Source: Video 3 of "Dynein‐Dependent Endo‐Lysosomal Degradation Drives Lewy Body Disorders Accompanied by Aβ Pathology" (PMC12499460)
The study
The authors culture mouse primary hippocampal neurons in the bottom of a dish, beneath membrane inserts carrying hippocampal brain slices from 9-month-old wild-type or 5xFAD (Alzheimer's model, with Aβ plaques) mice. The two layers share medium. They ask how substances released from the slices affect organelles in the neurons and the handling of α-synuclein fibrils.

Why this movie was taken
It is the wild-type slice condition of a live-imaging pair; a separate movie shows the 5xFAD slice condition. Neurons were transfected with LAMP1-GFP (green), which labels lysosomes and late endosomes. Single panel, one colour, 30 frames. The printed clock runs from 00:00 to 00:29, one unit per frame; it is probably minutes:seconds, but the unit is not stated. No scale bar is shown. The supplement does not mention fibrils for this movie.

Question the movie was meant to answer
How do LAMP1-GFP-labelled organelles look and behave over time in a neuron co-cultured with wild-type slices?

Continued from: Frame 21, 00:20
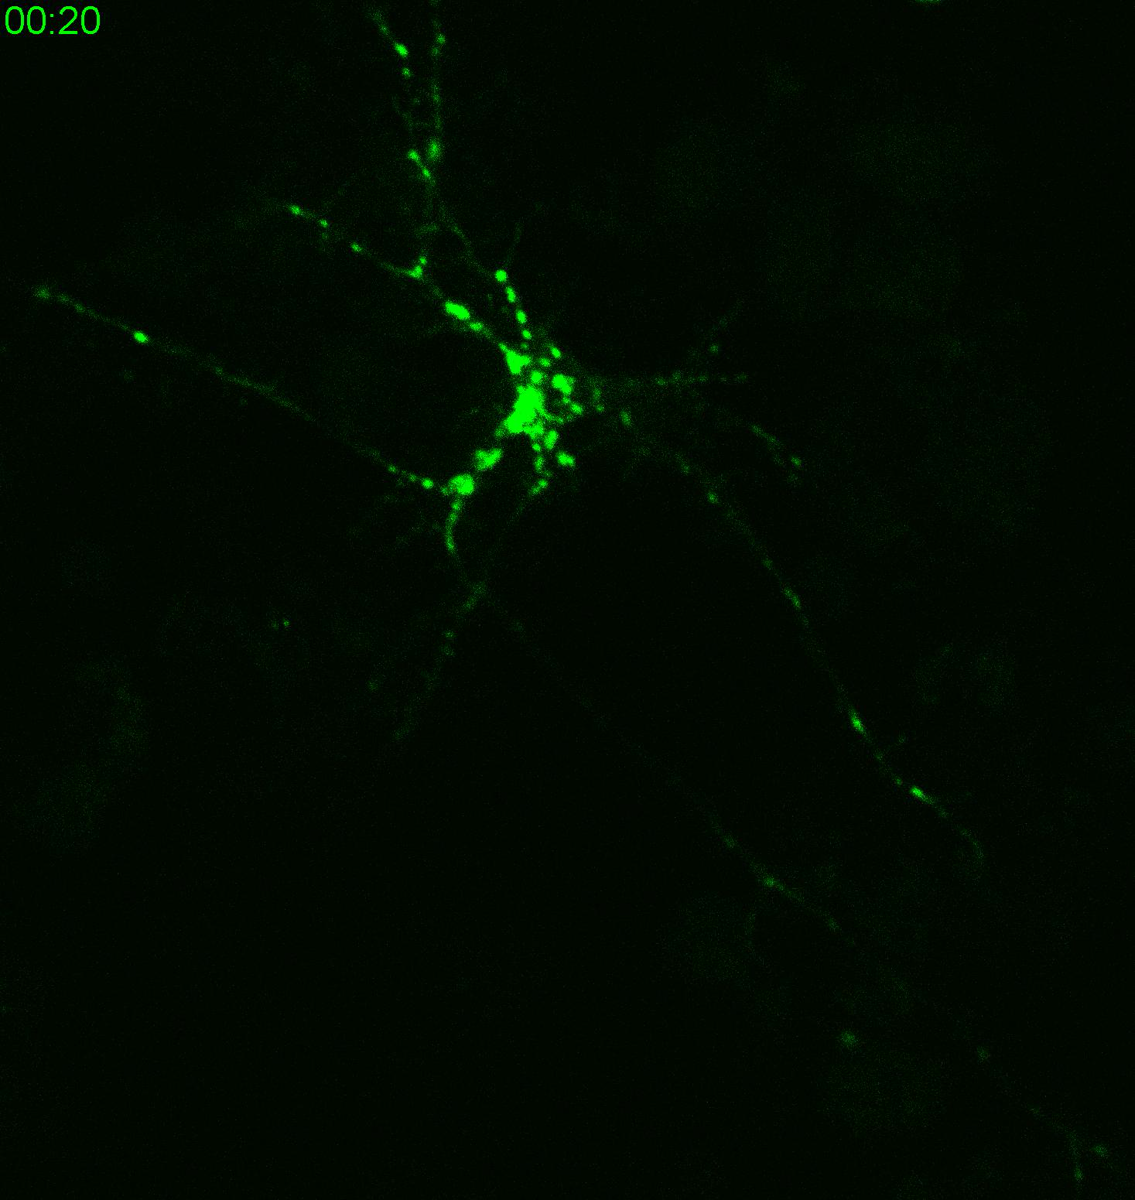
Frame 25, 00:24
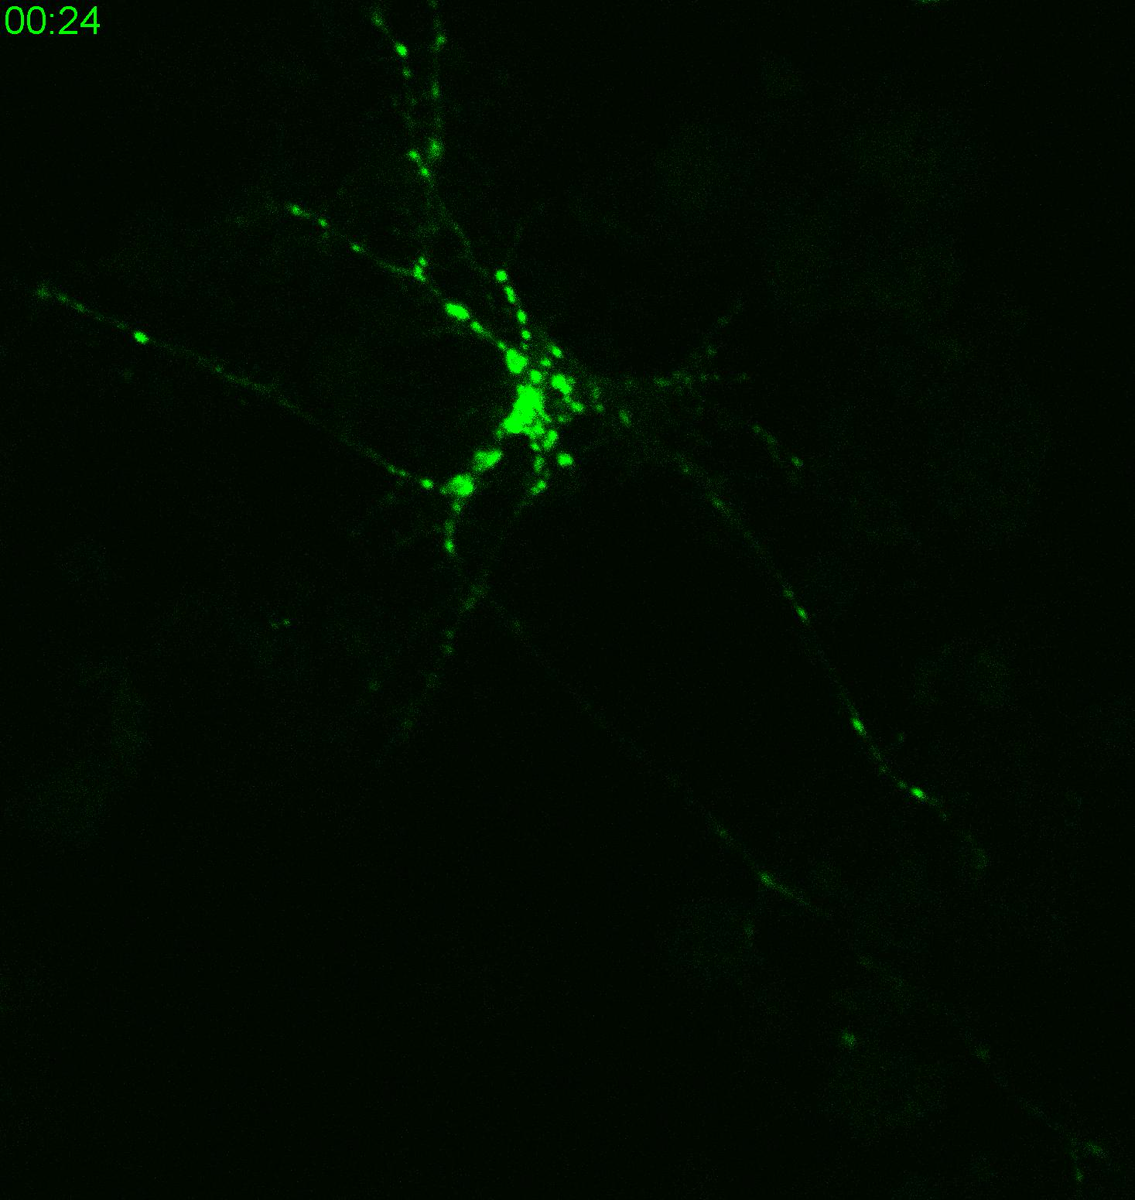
The neuron's inward transport on the neurite opposite the branch point ends at the fainter organelle and then reverses. At 00:21 the travelling LAMP1 organelle lies on top of that stationary one, and the two read as a single brighter spot. From 00:22 the brighter body moves outward again, and by 00:24 it is about two organelle lengths away, with a faint body left at the meeting place from 00:23. The simplest reading is contact or close overlap followed by parting, so lasting fusion is not supported, though brief membrane or content exchange cannot be excluded and the two could have swapped roles. A reversal would fit an organelle carrying both dynein and kinesin, with the balance shifting between them, so dynein alone no longer explains its path.

Below the branch point, the streak gathers toward its outer end. The body there, at the site of the earlier stationary organelle, becomes compact and brighter from 00:22, a fainter one lies nearer the cluster by 00:24, and LAMP1 signal at the branch mouth falls by about a third. Membrane is probably moving outward along the shaft, whether as a tubule being pulled in or as separate organelles.

The somatic pool and most other neuritic organelles hold position.

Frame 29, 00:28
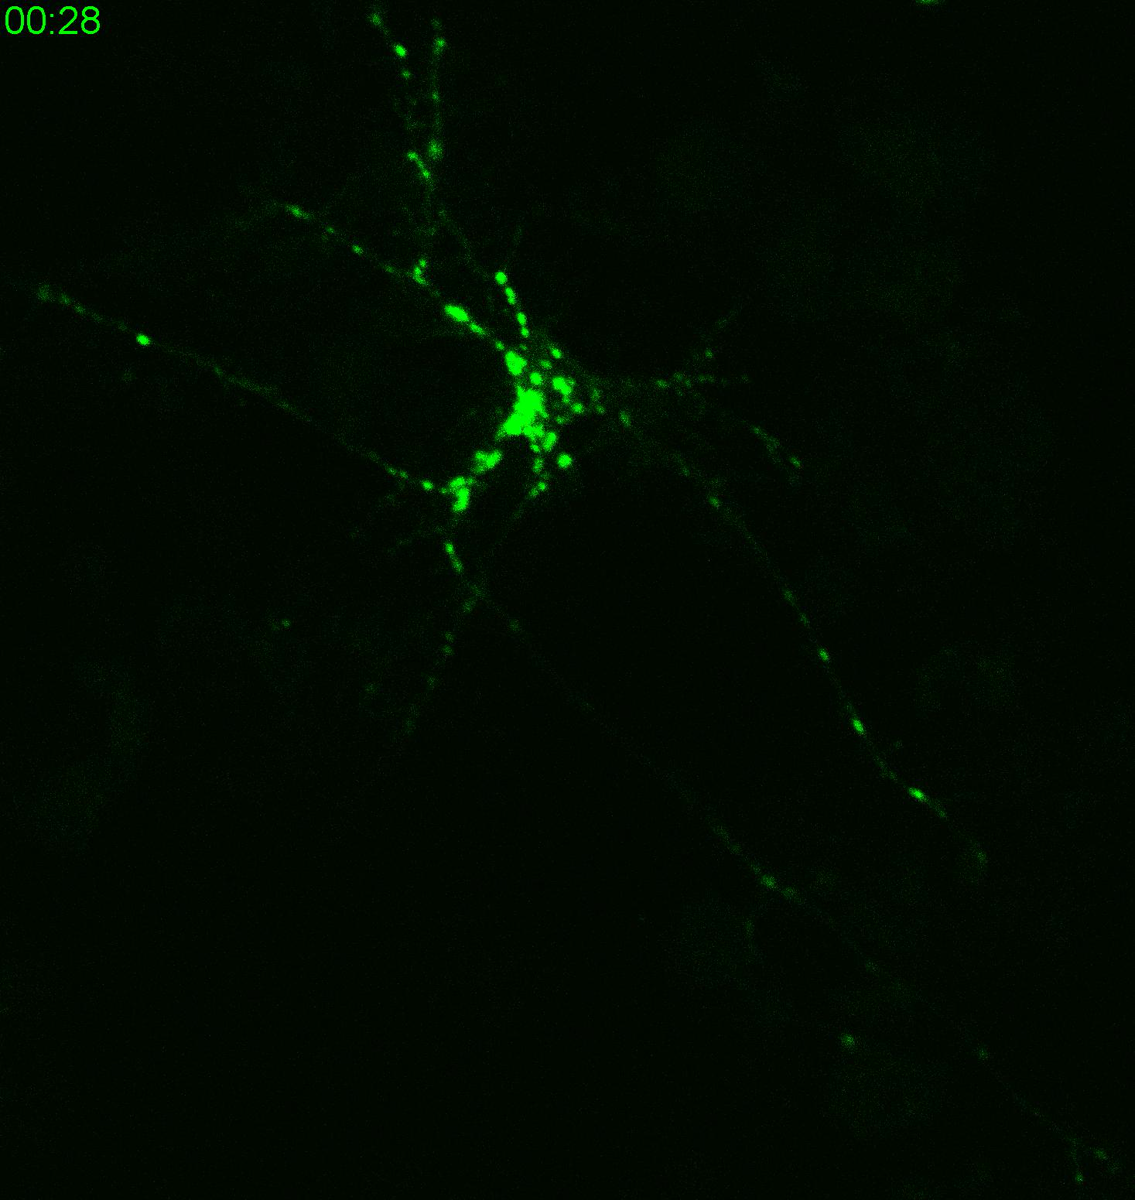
The neuron carries the LAMP1 organelle on the neurite opposite the branch point still farther from its soma, confirming the reversal. The organelle creeps outward until 00:26, jumps about three of its own lengths by 00:27, then nearly stops by 00:28, retracing part of its inward path toward its former partner. The stationary body stays at the meeting place and a second faint one trails between them, so the two have not lastingly fused, although their overlap at 00:21 leaves some doubt about which is which. Such slow-fast-slow reversals fit opposing motors sharing one cargo, or a switch between microtubules of opposite polarity if this is a dendrite.

Below the branch point, the last of the streak leaves the branch mouth and reaches the compact body, which stretches outward around 00:26 and looks double by 00:28. Signal in this outer body rises by about half from 00:24 while the mouth loses about a third, and their sum stays roughly level, so LAMP1 membrane has probably moved outward from the mouth rather than gone out of focus. Whether it fused with the organelle waiting there or only packed against it is not resolved. The cluster then sends a new bulge into the branch mouth. The somatic pool stays packed in place.

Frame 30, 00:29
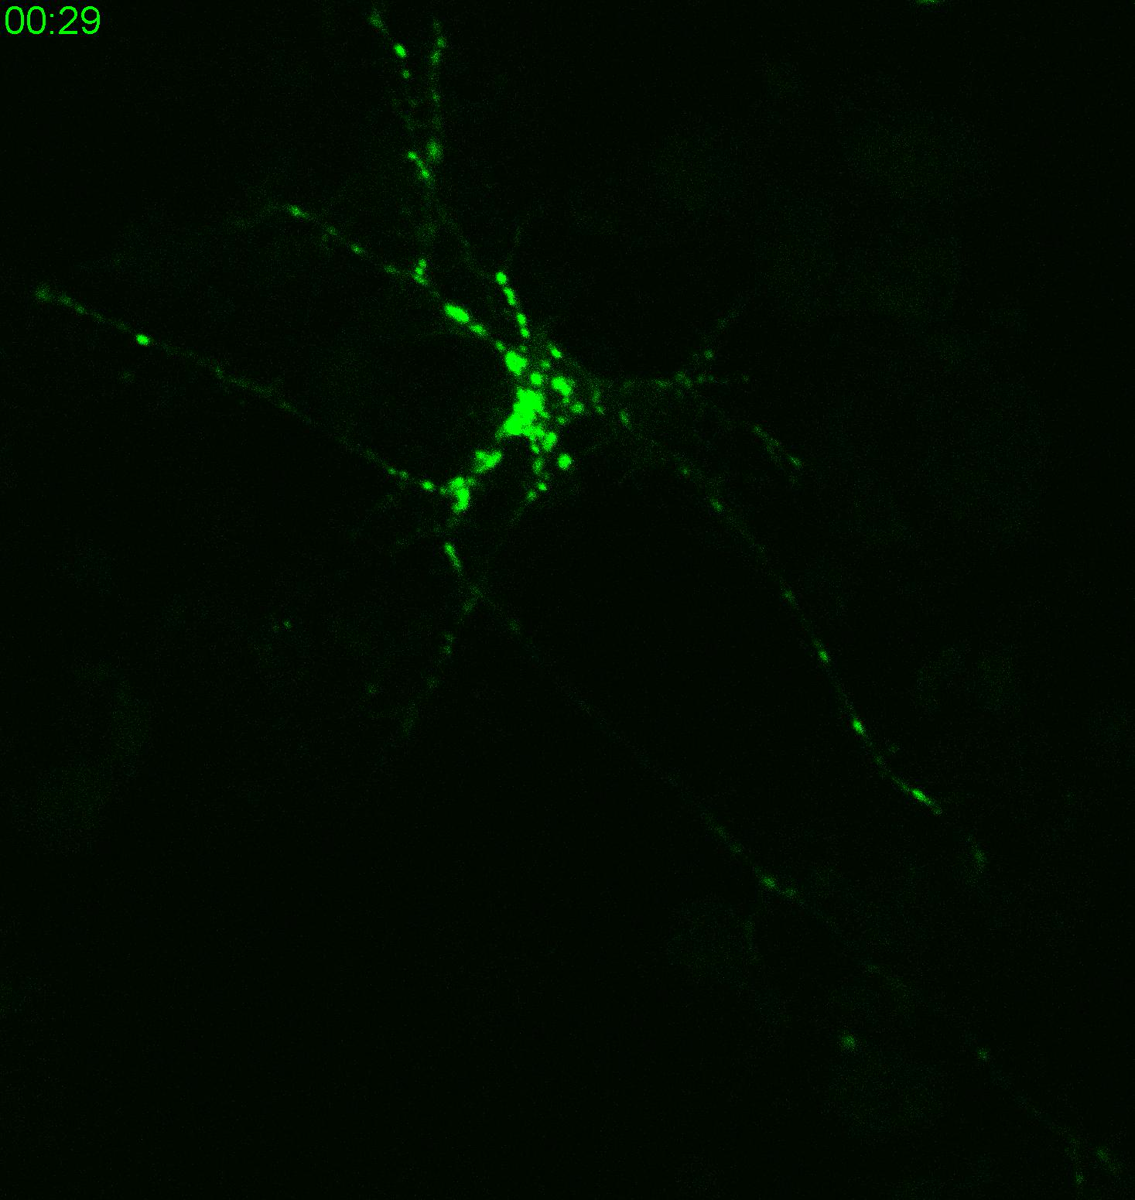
The neuron keeps most of its late endosomes and lysosomes paused in this last step, but a few still move. On the neurite opposite the branch point, the LAMP1 organelle that had reversed holds its place, so its outward run has ended in another stall. The faint organelle trailing it apparently runs outward by more than two organelle lengths in this single step and comes up against it, so a second body probably stops at the same place. In one of the parallel neurites, an organelle parts from a docked bead and steps toward the soma. Two puncta beside the soma draw a little apart, a shift too small to tell a motor step from jostling.

Below the branch point, the pair seen at 00:28 looks like one continuous rod in the same place, so it was not clearly two separate organelles; a tubule or touching bodies fit equally well.

Over the whole movie, this neuron keeps a stable somatic pool and many stationary neuritic organelles while a few make intermittent runs both ways. Endolysosomal transport therefore works in this wild-type-slice neuron, but one cell cannot establish normal rates, and LAMP1-GFP does not show whether the lysosomes degrade cargo.

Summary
This hippocampal neuron keeps most of its late endosomes and lysosomes docked and moves only a few along its neurites. LAMP1-GFP marks their membranes, so it reports position and shape. A dense somatic pool and beads along the neurites largely hold position from 00:00 to 00:29, though the upper part of the somatic cluster separates from about 00:10.

Single organelles run in both directions. On the long neurite opposite the branch point, a bright body becomes two by 00:08. The inner one travels toward the soma, pauses from 00:12 to 00:16, meets a fainter organelle at 00:21, reverses from 00:22 and stalls again by 00:28. Dynein and kinesin sharing this cargo would explain its path, as would a switch between oppositely oriented microtubules. On the thin, very long neurite leaving the branch point, one organelle runs inward from 00:02 to 00:09 while another runs outward and parks past a fork by 00:09. In one of the parallel neurites, an organelle creeps inward, reverses after 00:04 and joins a docked pair by 00:09; an organelle leaves that pair outward by 00:15 and reaches the next beads at 00:17. Below the branch point, LAMP1 membrane stretches into a streak from about 00:11, reaches a stationary organelle by 00:15 and gathers there by 00:27, forming a rod at 00:29.

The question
The movie answers partly. In this wild-type-slice neuron, LAMP1 organelles appear as a packed somatic pool with round or elongated bodies spread far along the neurites (00:00). Most remain stationary, while a few move both outward and inward with pauses (00:08, 00:16, 00:21, 00:29). Some change shape, most clearly below the branch point. The neuron shows no progressive somatic collapse or obvious swelling of the whole population.

One neuron, with an uncertain time unit and no scale bar, cannot give typical speeds or sizes. Nor does the movie show acidity, degradation or fibril handling. Any effect of 5xFAD slices requires the paired movie and more cells.

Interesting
First, the reversing organelle ends at 00:29 almost exactly where it paused at 00:16, measured against its nearly stationary partner, and a second faint organelle comes up against it there. The neurite may have a preferred docking site. In dendrites of cultured hippocampal neurons, lysosomes stall at actin patches associated with synapses (PMC6669925). Confidence is low, since one return could be chance; repeated kymographs with actin and synaptic markers would test it.

Second, this organelle overlaps a fainter stationary one at 00:21, yet two bodies are separate again from 00:23. They may have overlapped in passing, or touched briefly without lasting fusion. Overlap and separation are clear, but contact is not. Faster, higher-resolution imaging with photoactivatable LAMP1 and a lumenal dye could distinguish passing from membrane or content exchange.

Third, LAMP1 membrane passes outward from the branch mouth to an organelle waiting below it: between 00:20 and 00:27 signal falls by more than half at the mouth and rises by about 70% at the organelle, while their sum changes little. The branch may be a site where lysosomes tubulate or are sorted into daughter neurites. The transfer is fairly certain, but tubulation is only moderately likely because packed organelles sliding in file could look the same. Super-resolution imaging with microtubule labelling and kinesin-1 inhibition could test this.

